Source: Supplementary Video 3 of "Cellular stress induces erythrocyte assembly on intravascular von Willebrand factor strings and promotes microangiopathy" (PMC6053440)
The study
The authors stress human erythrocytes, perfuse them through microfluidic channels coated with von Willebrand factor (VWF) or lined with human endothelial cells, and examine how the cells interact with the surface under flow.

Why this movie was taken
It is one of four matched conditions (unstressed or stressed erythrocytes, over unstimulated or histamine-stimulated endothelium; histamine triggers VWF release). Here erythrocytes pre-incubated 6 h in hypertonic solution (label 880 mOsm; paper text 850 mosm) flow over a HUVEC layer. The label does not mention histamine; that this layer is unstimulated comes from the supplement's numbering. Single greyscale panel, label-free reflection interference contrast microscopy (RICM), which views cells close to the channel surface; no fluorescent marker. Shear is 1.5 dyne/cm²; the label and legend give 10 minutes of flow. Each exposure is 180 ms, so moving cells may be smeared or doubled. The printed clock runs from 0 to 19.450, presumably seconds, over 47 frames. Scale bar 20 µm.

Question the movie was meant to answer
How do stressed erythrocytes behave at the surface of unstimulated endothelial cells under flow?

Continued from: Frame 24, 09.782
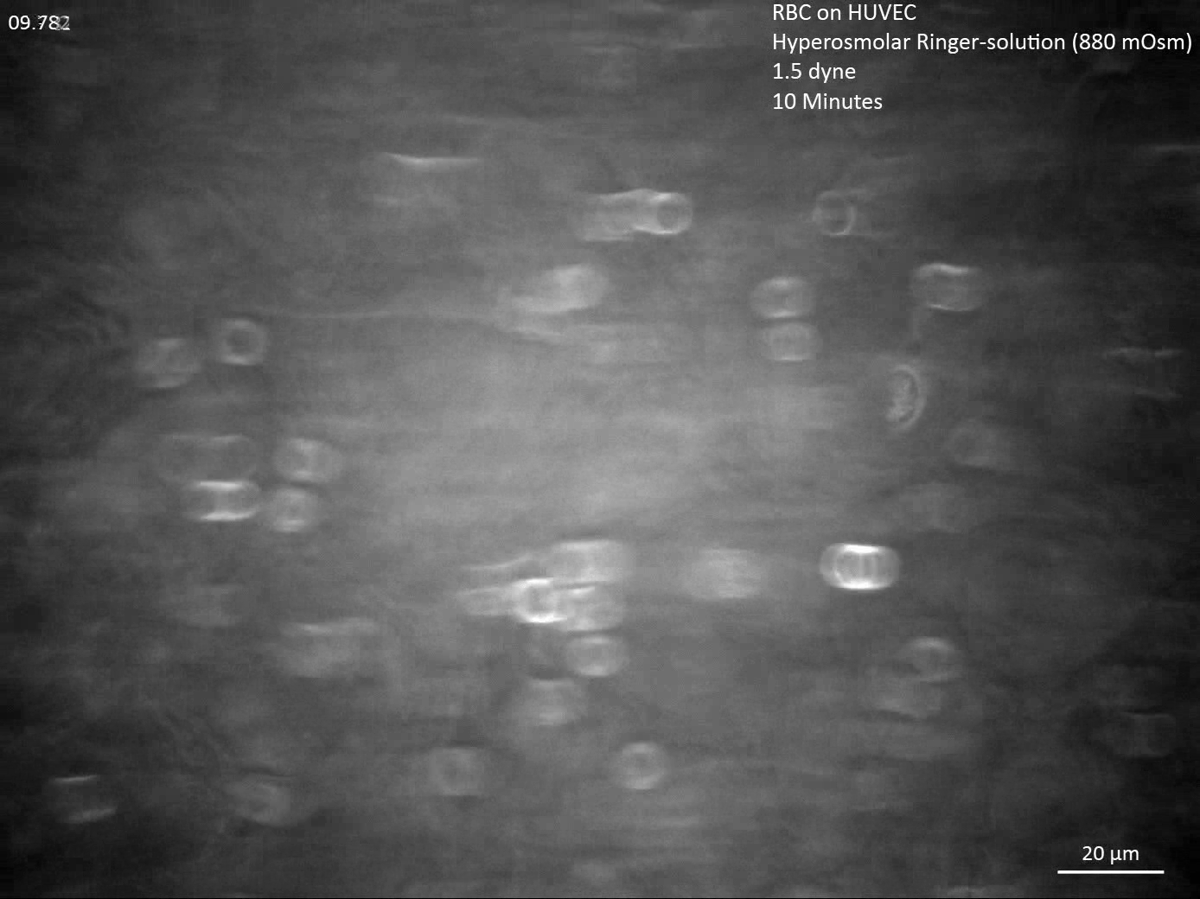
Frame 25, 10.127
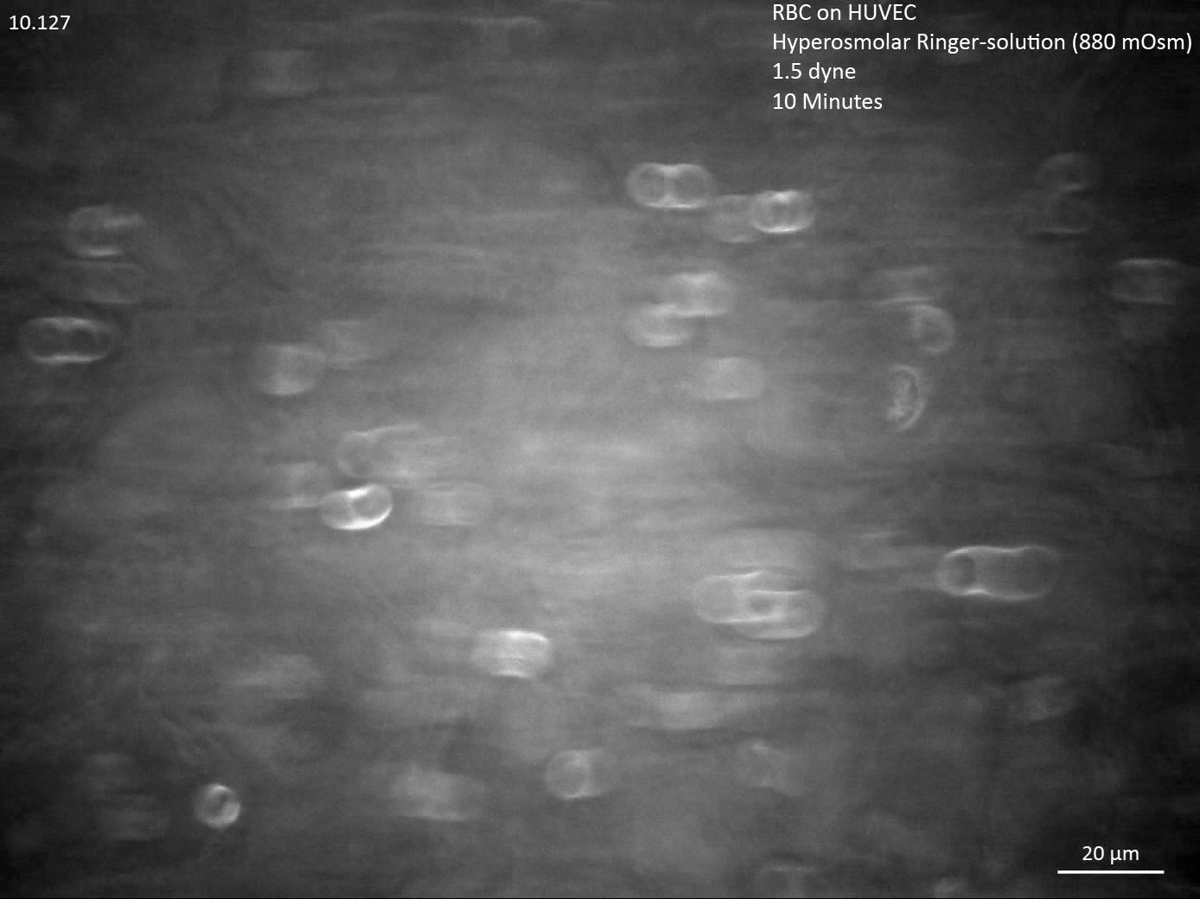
The unstimulated endothelium still lets the stressed erythrocytes go after slowing them. By the likeliest matches, the mid-layer bunch has moved about 35 µm together, near 100 µm/s against the earlier 60 µm/s, so whatever held it back was brief and reversible. Its overlapping leaders no longer trail tails, which weakens a membrane-tether reading and favours motion or tilt during the exposure.

Other traceable cells cover mostly 60–80 µm/s. The bright erythrocyte followed earlier advances at about 75 µm/s, close to what its doubled outline now implies, so blur does not always underestimate speed as I suggested.

Two erythrocytes upstream have reached the granular cell's flank, probably at about 70–75 µm/s; the nearer has a sharp edge, but no slowing is shown yet. A sharp ring near the lower upstream edge probably also came from upstream, so it could be a momentary pause, not arrest. Only the granular cell persists in place.

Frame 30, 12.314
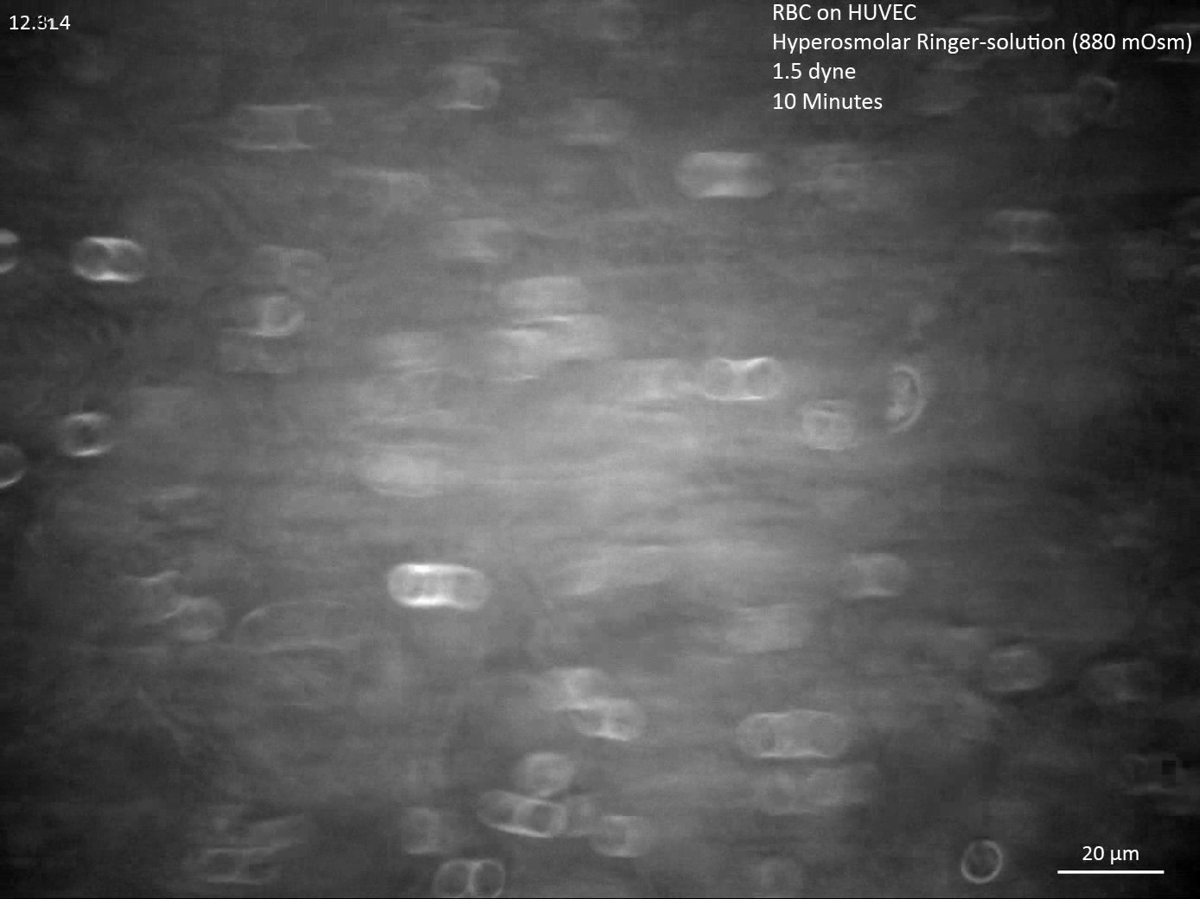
The unstimulated endothelium still slows some stressed erythrocytes without visibly accumulating them. A bright cell that was entering upstream at 10.1 s crossed about 175 µm in 1.7 s, near 100 µm/s throughout, passing beside the granular cell without stopping. The two erythrocytes at that cell's flank cleared within half a second and different ones now approach, so it remains an obstacle rather than a trap. The sharp ring near the lower upstream edge also left its spot, ruling out lasting arrest there.

Mid-layer, sharp rings slowed, by the likeliest matches, to about 30 µm/s, their place emptied, then another bunch formed and loosened within half a second. Recurrence at one site suggests a shared local cause, probably monolayer relief retarding flow, though a weakly adhesive patch is possible; cell identities are uncertain in the crowd.

Near the lower downstream edge a very sharp ring again stands on the line where erythrocytes stopped at 0.5–0.9, 4.7 and 8.9 s, all within about 1 µm of each other along the flow. That endothelial site now looks like a genuine catching place, whether by shape or by stickiness.

Another candidate lies about 35 µm downstream of the granular cell and well to its side: a ring within about a micrometre of where one lay 0.46 s earlier. It may be briefly held, or a replacement.

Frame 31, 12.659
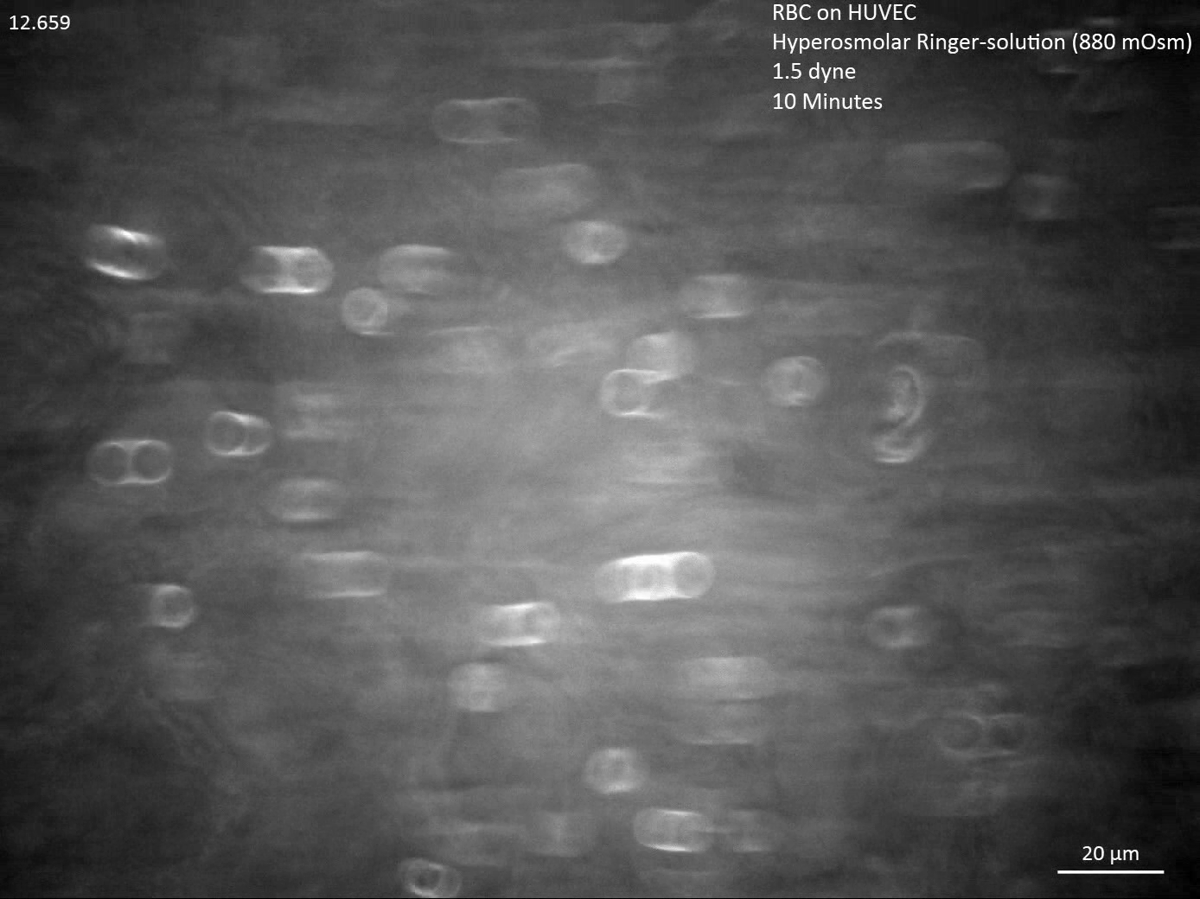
The unstimulated endothelium again releases the stressed erythrocytes it slows. The candidate hold downstream of the granular cell has failed: the ring there left within 0.35 s and nothing replaced it, so that was at most a short pause.

The mid-layer bunch has spread out. By the likeliest matches, most members advanced at about 70–80 µm/s while one sharp ring lagged near 35–40. Neighbours moving at different speeds over the same stretch suggest that distance from the wall or individual contacts matter as well, so monolayer relief alone, which I favoured, is too simple. Away from obstacles, the brightest cell covers about 120 µm/s and others 70–105.

The granular cell remains fixed. The erythrocyte just upstream has probably moved onto its flank at about 40 µm/s and now appears as a curved edge against it, which fits a cell deflected or tilted by an obstacle. Another erythrocyte waits just upstream, either slowed to about 30 µm/s or newly arrived; capture is not shown for either.

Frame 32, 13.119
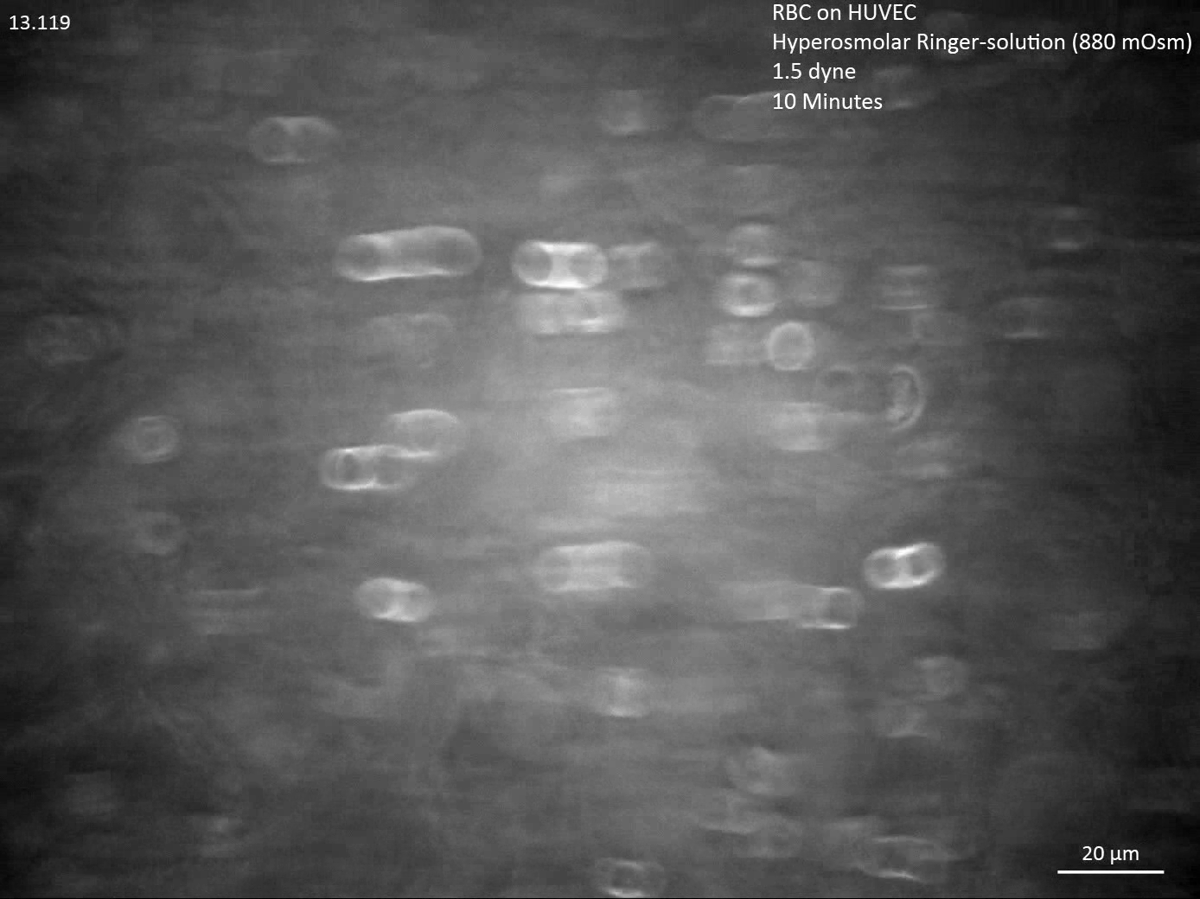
The unstimulated endothelium still carries the stressed erythrocytes along, and the two cells meeting the granular cell were not clearly captured. The curved edge on its flank has gone, so that cell probably slid past. The erythrocyte waiting upstream has left its spot; a faint outline now nearer the granular cell may be that cell creeping at about 20 µm/s or a faster newcomer from mid-layer. The granular cell itself holds.

Most traceable cells ran freely. The three brightest advanced at about 100–115 µm/s, while several duller ones made 60–90. Brightness may partly reflect closeness to the surface, but tilt and interference also change it, so it cannot rank distance from the wall.

One sharp, round ring just upstream and to the side of the granular cell is the new candidate for slowing. It probably came from the former mid-layer bunch at about 50 µm/s, which should smear it. Its faint upstream tail suggests deceleration during the exposure, although another cell behind it would look similar. No adhesion is shown.

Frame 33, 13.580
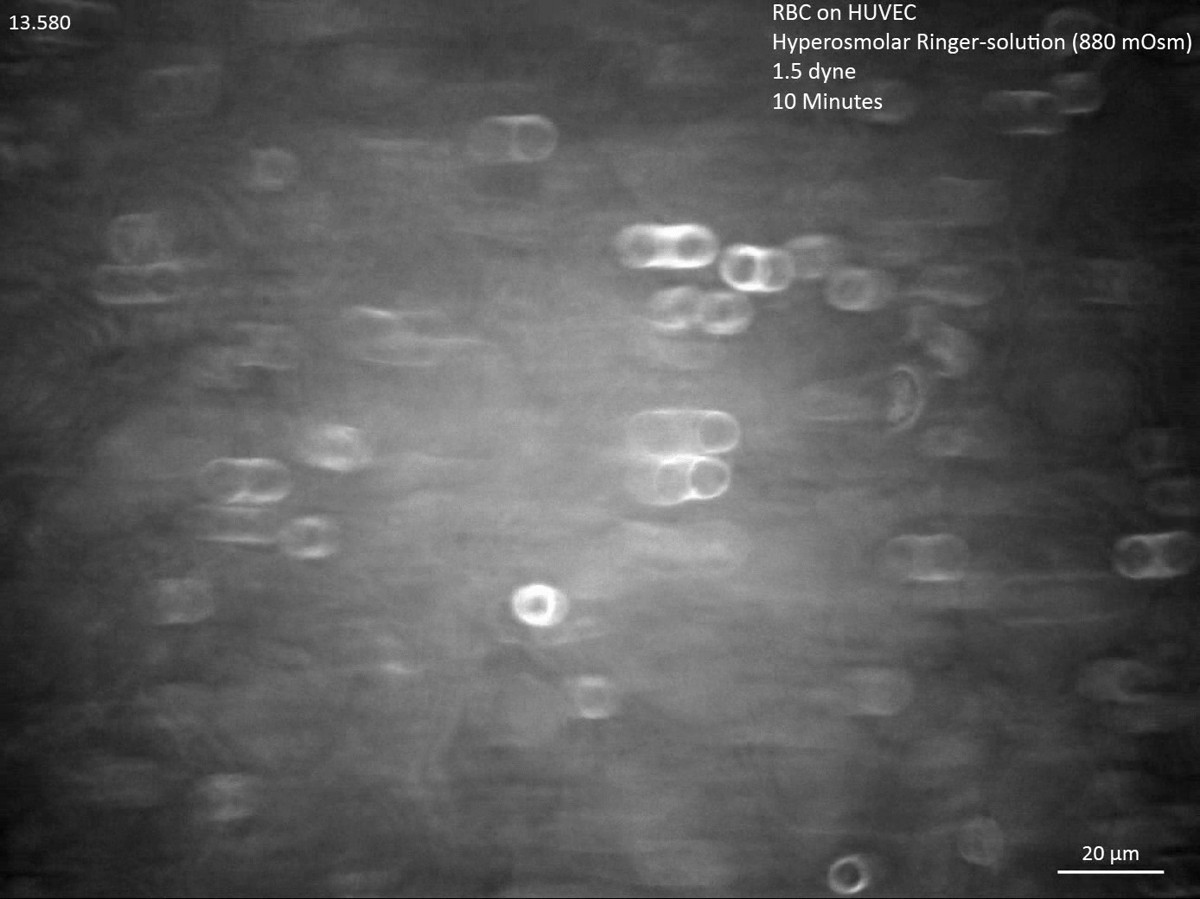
The stressed erythrocytes still cross the unstimulated endothelium without lasting capture. The sharp ring beside the granular cell has left its spot and is probably the blurred outline now past that cell's flank, an average near 65 µm/s. The faint outline touching the granular cell has gone too, while the granular cell stays fixed.

A very bright erythrocyte in the lower mid-layer now looks almost stationary, yet by the likeliest match it came there at about 60 µm/s. Another sharp ring farther along probably averaged 90. A cell can therefore travel at ordinary speed and still be caught nearly at rest during one exposure, so its motion is uneven.

Two neighbours end together in crisp leading rings with blurred upstream bodies, as if both slowed late in the exposure. A pulse in the perfusion would do this to every cell at once, but most doubled outlines across the layer are about equally sharp at both ends. Uneven contact with the endothelium, local relief or a change of tilt are therefore at least as likely.

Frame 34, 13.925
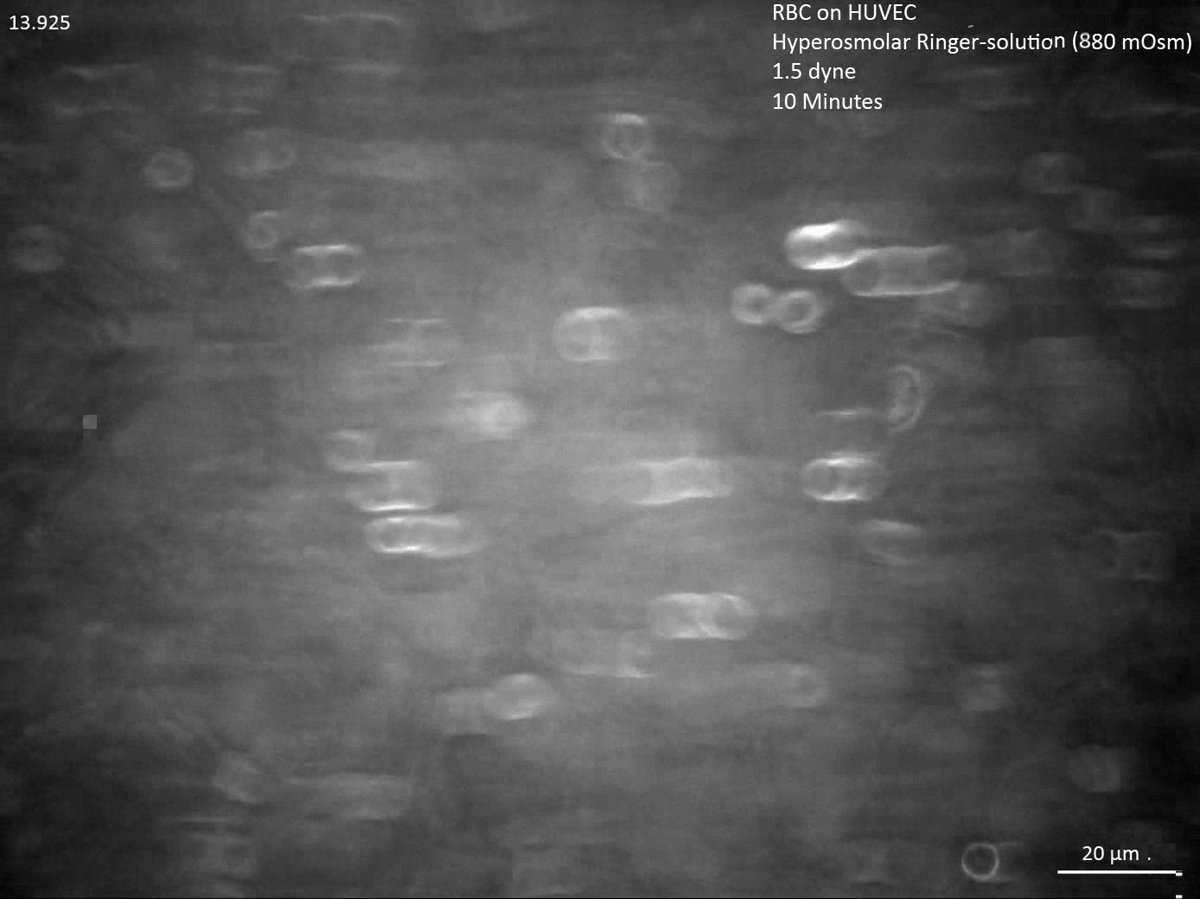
The stressed erythrocytes still cross the unstimulated endothelium without lasting capture. The very bright cell that looked almost stationary has probably covered about 31 µm in 0.35 s, near 90 µm/s, so any hold was brief. Two bright neighbours averaged roughly 80–90 µm/s.

Near the lower downstream edge an erythrocyte is caught in the act of leaving: a crisp ring stands on the line where cells stopped earlier, with a faint blurred copy about 6 µm downstream. The simplest reading is that it rested there for much of the exposure and then let go. Some moving cells also show crisp upstream and blurred downstream ends, but this is not shared across the layer, so a perfusion pulse is not needed to explain it.

Beside the bright cells, two linked rings advanced only about 15 µm, near 43 µm/s. They may be two slow erythrocytes or one recorded twice; closer passage to the wall or weak contacts could retard them. One of the two adjacent leading rings probably advanced at about 70 µm/s, while the other cannot be traced. The granular cell remains fixed, with no erythrocyte clearly retained against it.

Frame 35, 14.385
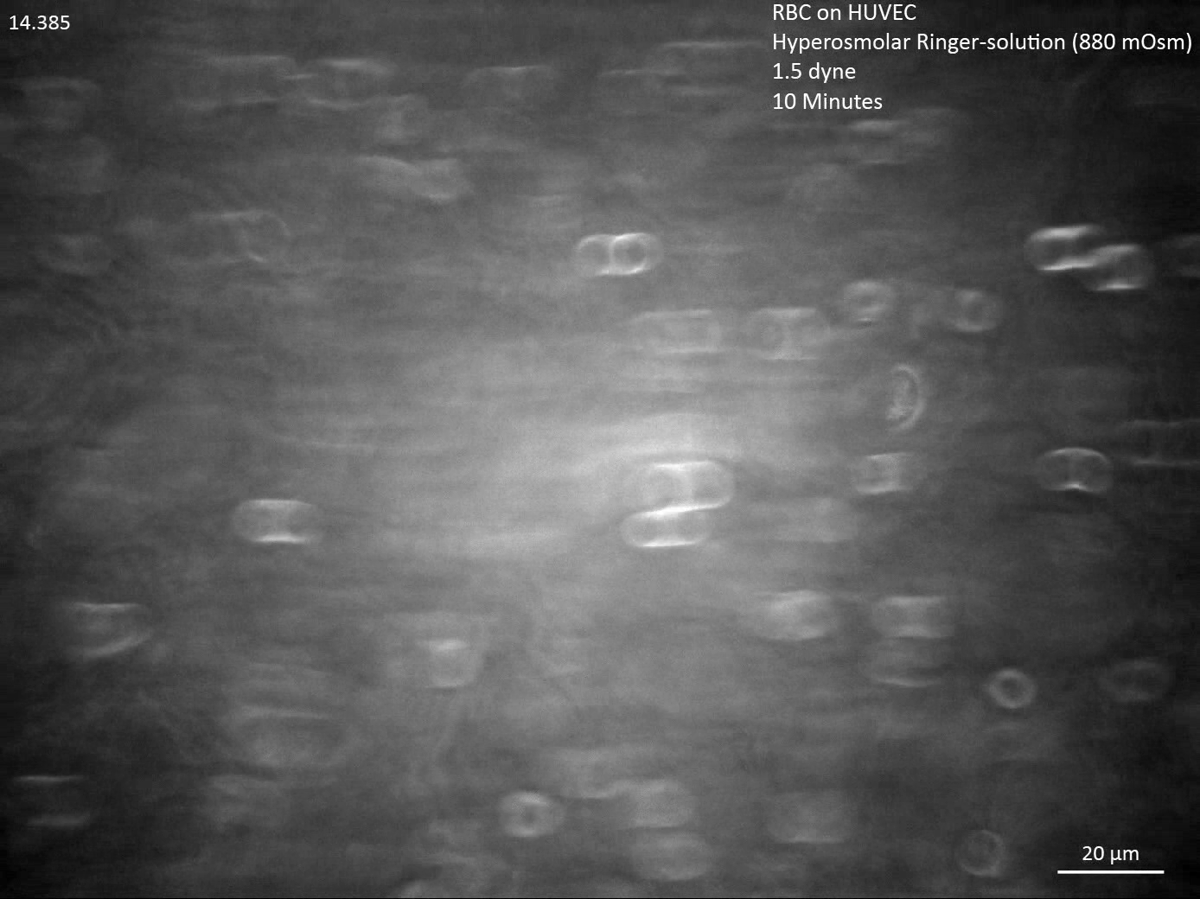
The unstimulated endothelium still lets stressed erythrocytes pass, and neighbouring cells travel at clearly different speeds. The two linked rings upstream and to the side of the granular cell have probably separated from about 8 to 20 µm apart, averaging roughly 45 and 70 µm/s. That favours two erythrocytes over one recorded twice, and it argues against a stable bond between them or to the layer. The bright pair beside them covered about 90–95 µm/s. In mid-layer, one erythrocyte probably overtook its neighbour at about 115 against 100 µm/s. A pulse shared by all cells cannot by itself separate neighbours, so height above the wall, tilt or weak contacts must also differ.

The granular cell stays fixed, with no erythrocyte against it. At the stop line near the lower downstream edge, a ring again lies within about 2 µm of the previous one. It is fainter and larger, and the earlier cell was already letting go, so this is probably a replacement. Different erythrocytes have now paused here at least seven times, within about 1 µm along the flow but spread some 7 µm across it. That is better explained by a short edge in the monolayer, raised or sticky, than by chance bonds.

